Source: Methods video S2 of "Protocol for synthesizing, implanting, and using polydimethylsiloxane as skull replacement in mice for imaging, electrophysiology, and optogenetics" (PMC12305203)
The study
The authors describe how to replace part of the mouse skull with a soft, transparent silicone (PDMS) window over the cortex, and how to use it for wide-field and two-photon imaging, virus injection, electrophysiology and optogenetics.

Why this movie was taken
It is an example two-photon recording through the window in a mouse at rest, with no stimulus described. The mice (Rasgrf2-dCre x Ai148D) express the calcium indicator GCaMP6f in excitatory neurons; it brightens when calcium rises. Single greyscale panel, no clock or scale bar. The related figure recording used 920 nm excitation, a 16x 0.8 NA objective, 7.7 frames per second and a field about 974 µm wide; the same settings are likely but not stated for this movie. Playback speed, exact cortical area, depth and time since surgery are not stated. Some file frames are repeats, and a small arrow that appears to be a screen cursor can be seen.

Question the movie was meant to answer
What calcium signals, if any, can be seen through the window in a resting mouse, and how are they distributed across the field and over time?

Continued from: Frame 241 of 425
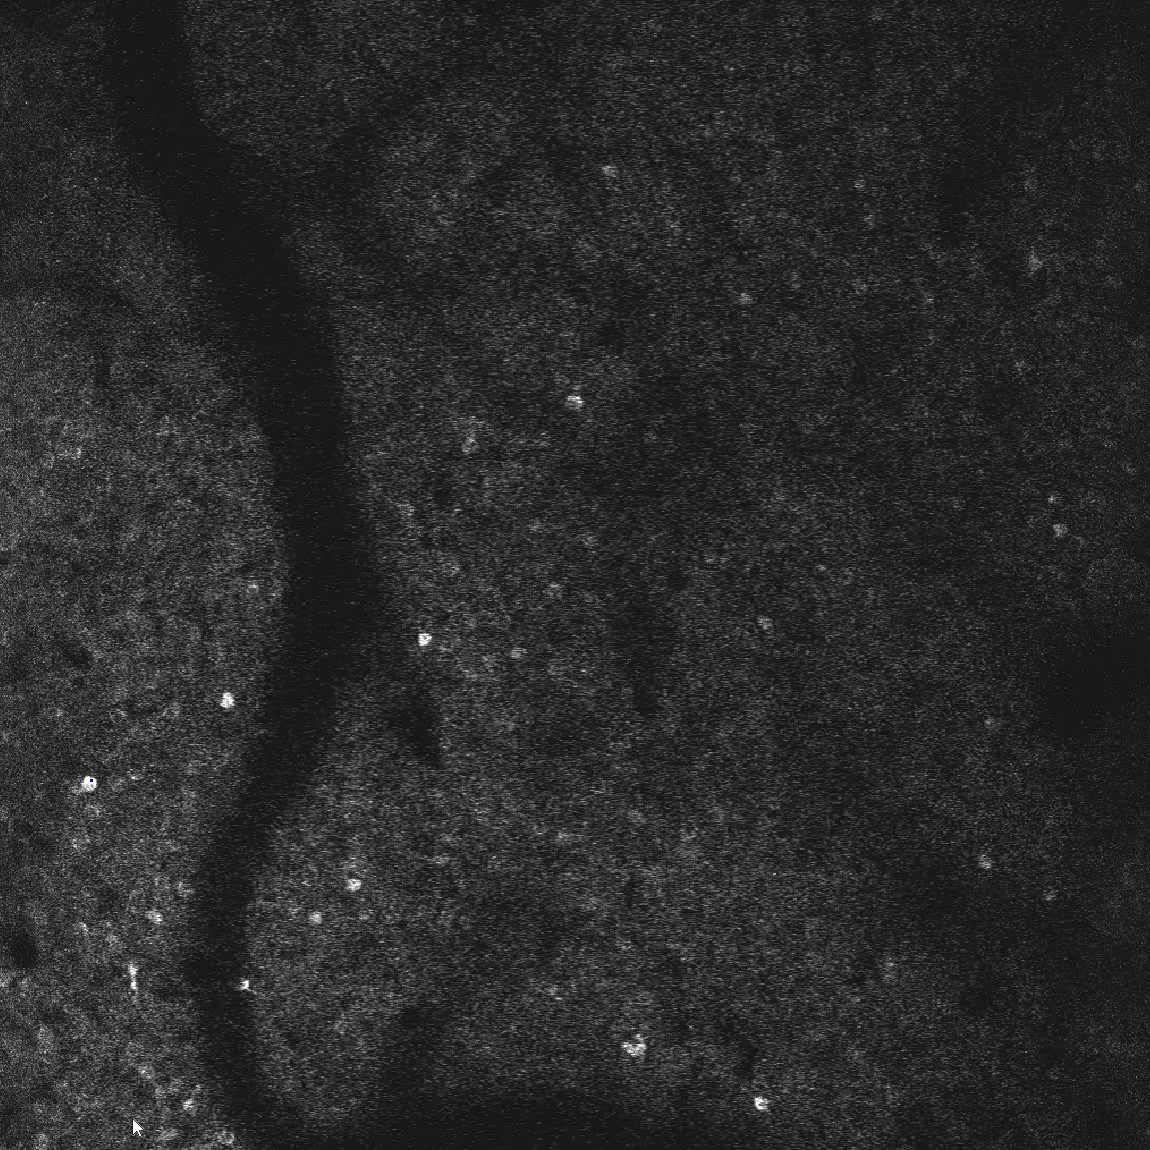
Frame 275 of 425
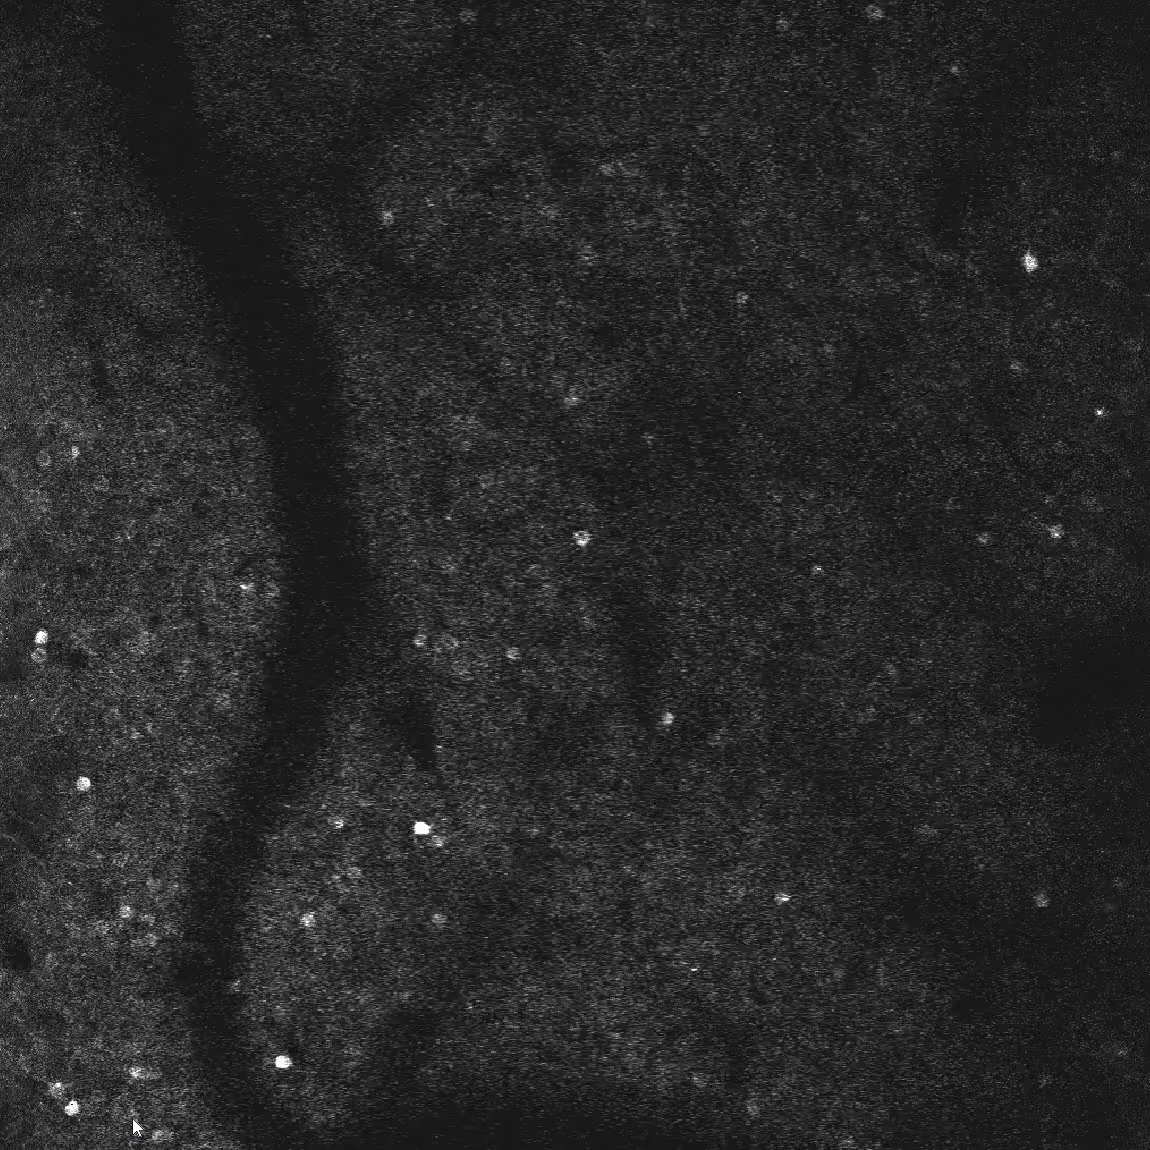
Pyramidal cells complete more staggered transients, then the cortex probably shifts in depth again. On the brighter side, one soma starts near saturation, fades to a dim but still visible body, then brightens strongly again in the same place, as expected if calcium is cleared between two bouts of spiking. Across the large vessel, a dim soma saturates briefly, returns to its former level and saturates again late. The elongated cell near the lower vessel dims, flares, then declines.

Shortly before the current frame, more cells light up within a few distinct frames than at any time in the preceding steady stretch. They lie on both sides of the large vessel, including one bordering it and several on the far side. The tissue is just starting to slide at that point, yet a few of them are cells already known at this depth. Part of this is therefore probably real firing, perhaps with arousal or movement as a shared cause, and part refocusing.

In the current frame, the elongated cell disappears while a saturated soma with a dim neighbour stands beside the small vessel, whose cross-section narrows. This arrangement resembles earlier excursions, so the plane may be revisiting a similar depth. The twice-active soma persists with a slight sideways shift. The newcomers' firing cannot be timed, and their joint appearance is not evidence of synchrony.

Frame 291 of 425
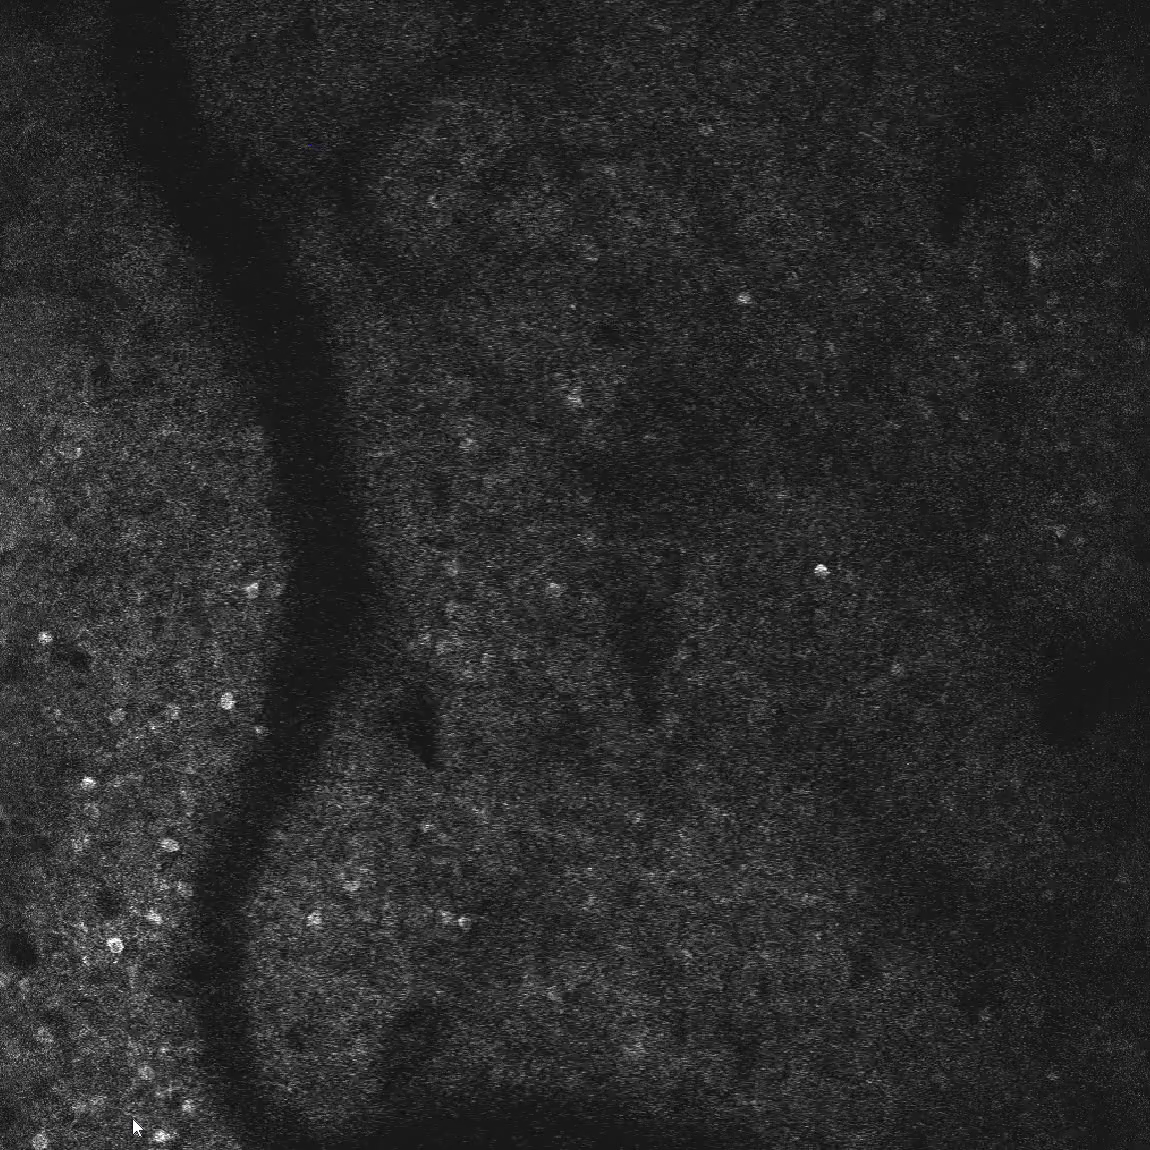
The cortex first stays displaced against its resting plane, then steadies, and several pyramidal cells on the brighter side light up at nearly the same time. Early on, many more somata than usual are bright on both sides, so refocusing remains a likely contributor. As the tissue settles, the saturated soma beside the small vessel dims but stays visible in place, which suggests calcium clearance, while its neighbour flares and then disappears. The elongated cell near the lower vessel briefly shows its forked processes.

Once the vessel outlines hold, a soma bordering the large vessel, one farther down and a third with a dark nucleus all brighten together. The second had already flared a few frames before, with a short process, and soon fades in place, which favours repeated calcium transients, while the third stays bright. This loose grouping could reflect shared local input, chance or residual refocusing, and it does not spread across the field.

Across the lower large vessel, another soma saturates through much of the interval, then falls to a dim level in the same place. Its persistence through the depth changes suggests sustained calcium from repeated spiking, followed by clearance.

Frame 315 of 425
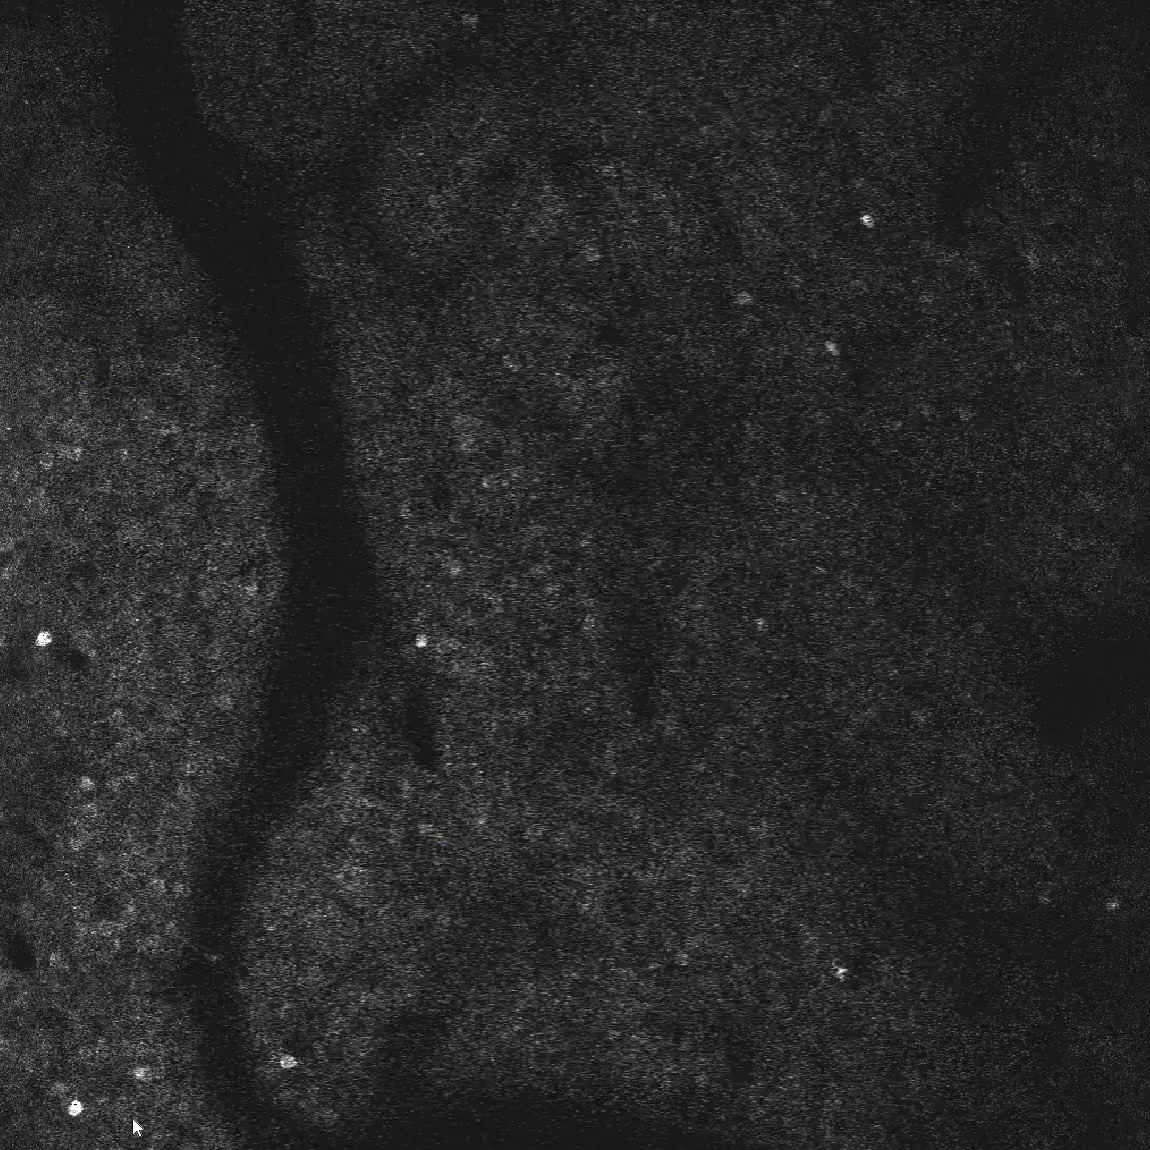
Pyramidal cells keep firing in staggered bouts, and one probably fires a strong burst. On the brighter side near the lower vessel, a soma that had sunk back flares past saturation with several processes radiating from it, then shrinks to a bright compact body without visible processes and finally almost disappears. The processes are probably dendrites, where back-propagating spikes can open calcium channels; their small volume is known to let calcium clear faster than in the soma. Because nearby cells stay recognisable during the flare, refocusing is an unlikely cause.

The neighbour with the dark nucleus dims in place and partly recovers, as expected of a fluctuating calcium level. The cell beside the small vessel at the edge brightens, dims, then saturates, while one across the large vessel comes on and stays bright.

At the end, several moderate somata fade together and a small vessel narrows, so slight depth drift probably contributes. Far-side flashes remain scattered, without a field-wide event.

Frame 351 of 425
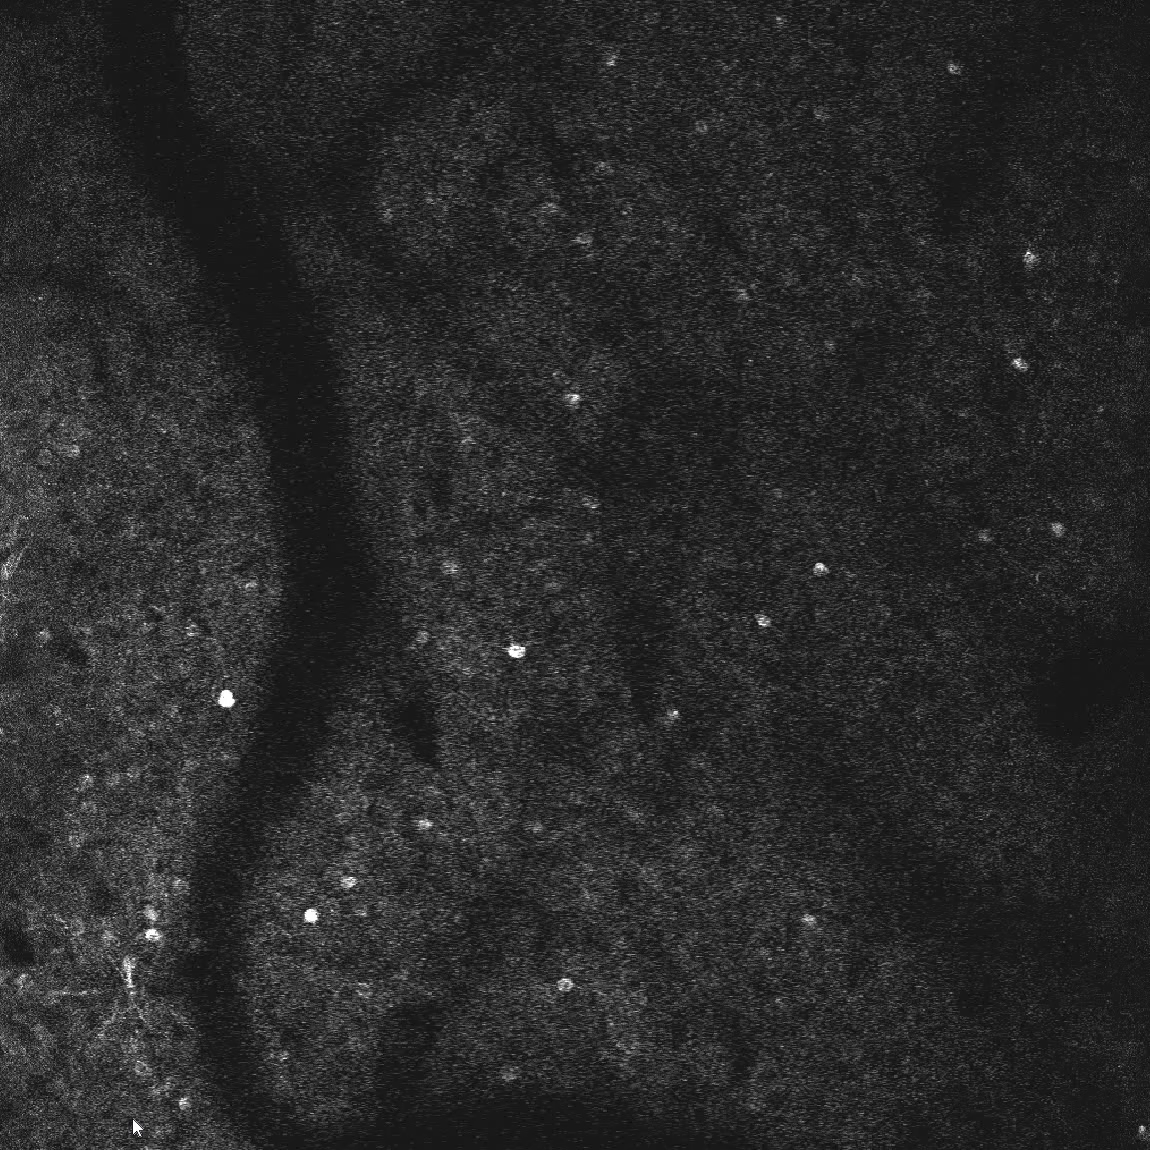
Two distant pyramidal cells rise and fall together, then the tissue slides again and different cells come into view. The soma beside the small vessel at the edge and another across the large vessel are both bright at first, dim, brighten, dim, brighten, dim, brighten once more and fade. The middle peaks come while the tissue is steady and both cells stay visible in place when dim, so depth oscillation is unlikely for them. Recurrent shared input could couple them. However, many other pairs match as well over so short a stretch, so chance remains possible.

The elongated cell near the lower vessel flares with forked processes that last a single distinct frame, while its soma stays bright into the next. Later it flares again with the same forks. Since the tissue is steady at the first flare, this favours dendritic calcium, which is known to clear faster than somatic calcium. Nearby, a soma across the lower large vessel brightens, sinks back, then saturates and stays so.

Toward the end, more somata light up on both sides, including a saturated one bordering the large vessel. That cell is known at this depth, so it is probably firing. But the tissue has just shifted by a few micrometres, several of the newcomers are cells that appeared in earlier depth excursions, and the cells normally visible show no joint rise. Refocusing therefore probably explains much of this change, and it is not a field-wide event.

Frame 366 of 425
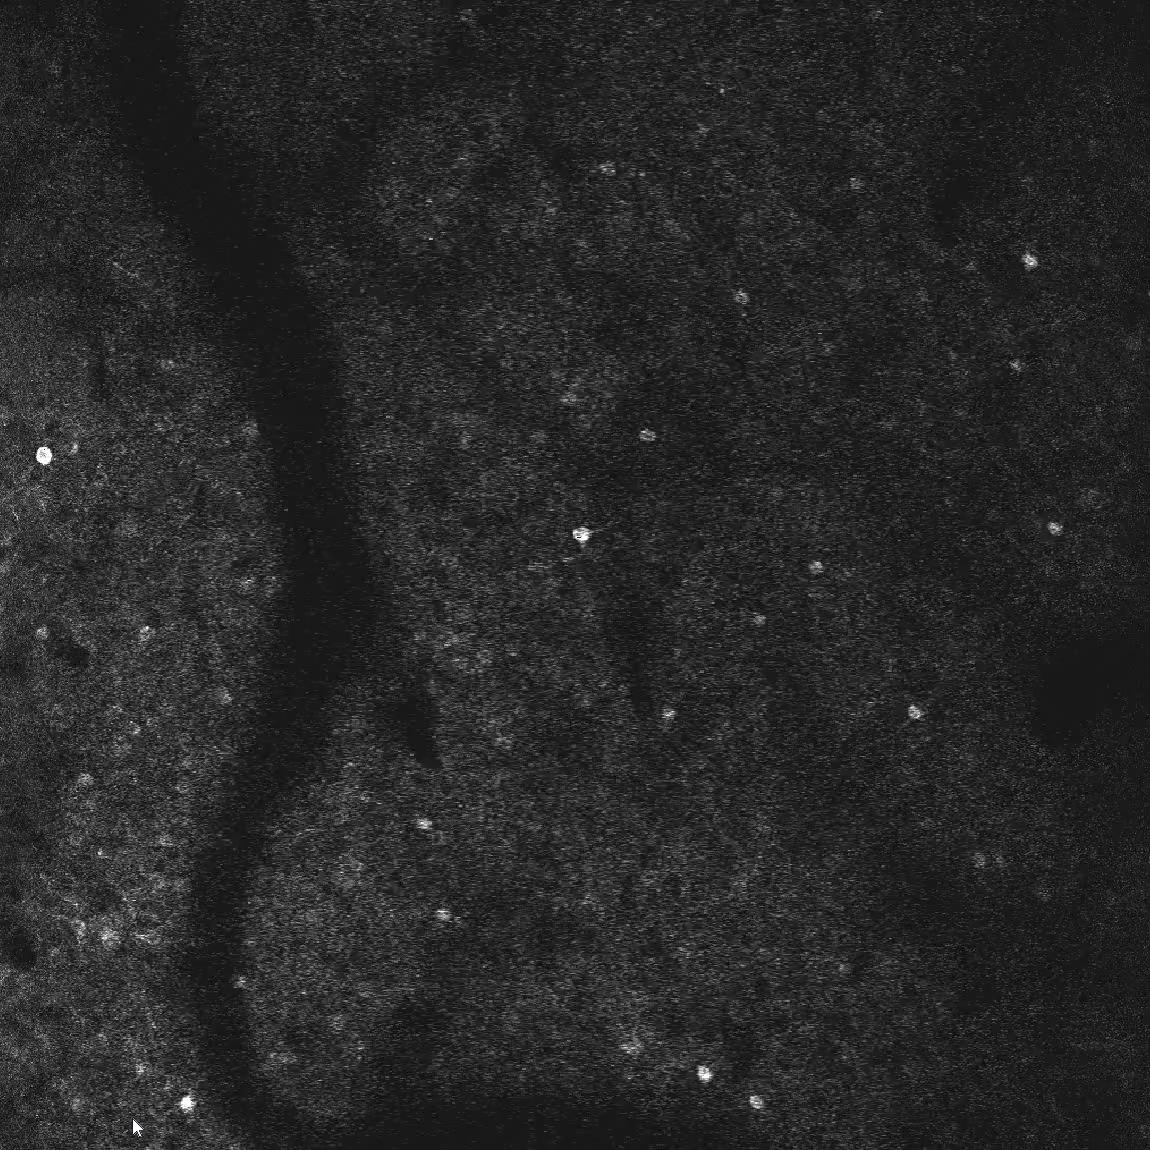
The number of bright pyramidal cells keeps growing at first, then falls, while the tissue shifts slightly several times. The peak comes partway through, with cells on both sides of the large vessel, and most have dimmed within a few distinct frames. Cells normally visible in this plane do not rise as a group, so the swell probably mixes firing with cells brought into focus.

Some transients still read clearly. The saturated soma bordering the large vessel fades stepwise in place to a faint body, as expected when pumps and exchangers clear calcium faster than new spikes admit it. Across the lower vessel, the saturated soma dims first, then its moderately bright neighbour saturates and fades, again suggesting separate spike schedules. The elongated cell loses its branching processes quickly. Other somata with short processes flare nearby, one of them for only a few frames, probably a brief burst that also loads proximal dendrites.

On the brighter side near the edge, a barely visible soma saturates, dims, then saturates again with a dark nucleus, consistent with two bouts of spiking. One far-side cell stays saturated for longer before declining. No field-wide event develops.

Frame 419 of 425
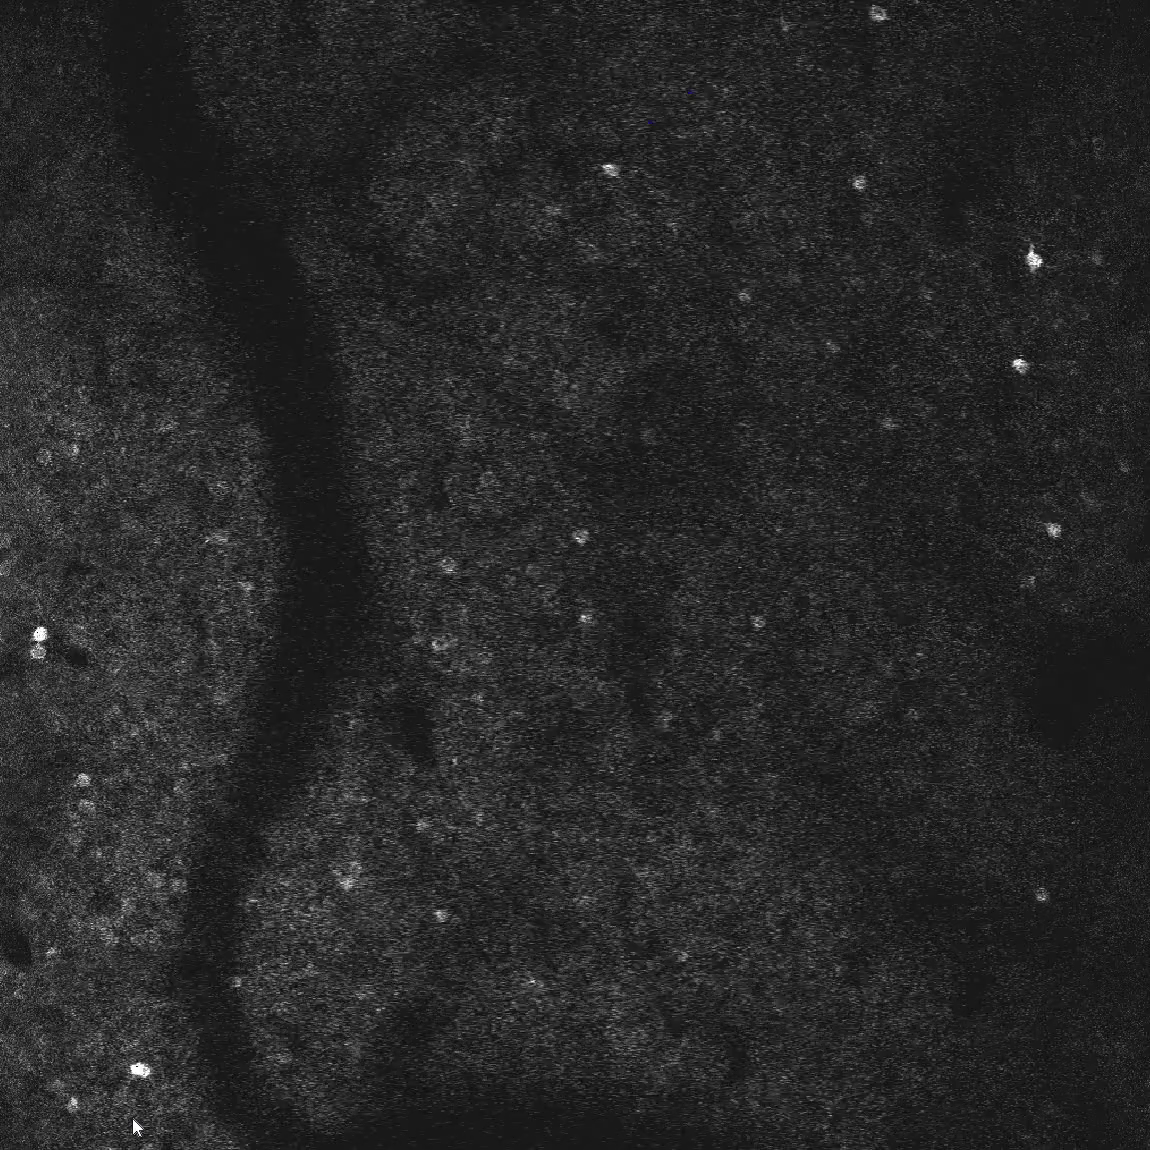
Individual pyramidal cells keep firing in staggered bouts, but the cortex is less steady than before and makes one clear excursion midway. Then many familiar somata drop out for a few frames, including those beside the large vessel, and return, as expected if the plane leaves their depth. On the brighter side, the soma beside the small edge vessel stays bright through much of the first half, fades, brightens again, dips, then saturates as its immediate neighbour appears. The tissue has shifted again at that last moment, so this pairing could be firing, refocusing or both.

Just after the excursion, several cells show their dendrites within the same few frames. The forked processes of the elongated cell appear first, and its soma follows. Across the lower vessel, a soma saturates with fine processes radiating from it, having stayed dim while the cell beside it flared earlier. Dendritic and somatic calcium from near-simultaneous bursts is likely, although a small depth offset probably decides which part of each cell is seen.

That radiating soma loses its processes, dips once, saturates again for longer, and dims only as the tissue shifts in the current frame, so calcium clearance need not explain its fall. A second, thin elongated cell beside the lower vessel flares later without branches. A far-side soma stays saturated for much of the interval, probably because repeated spikes let calcium summate. No field-wide event appears.

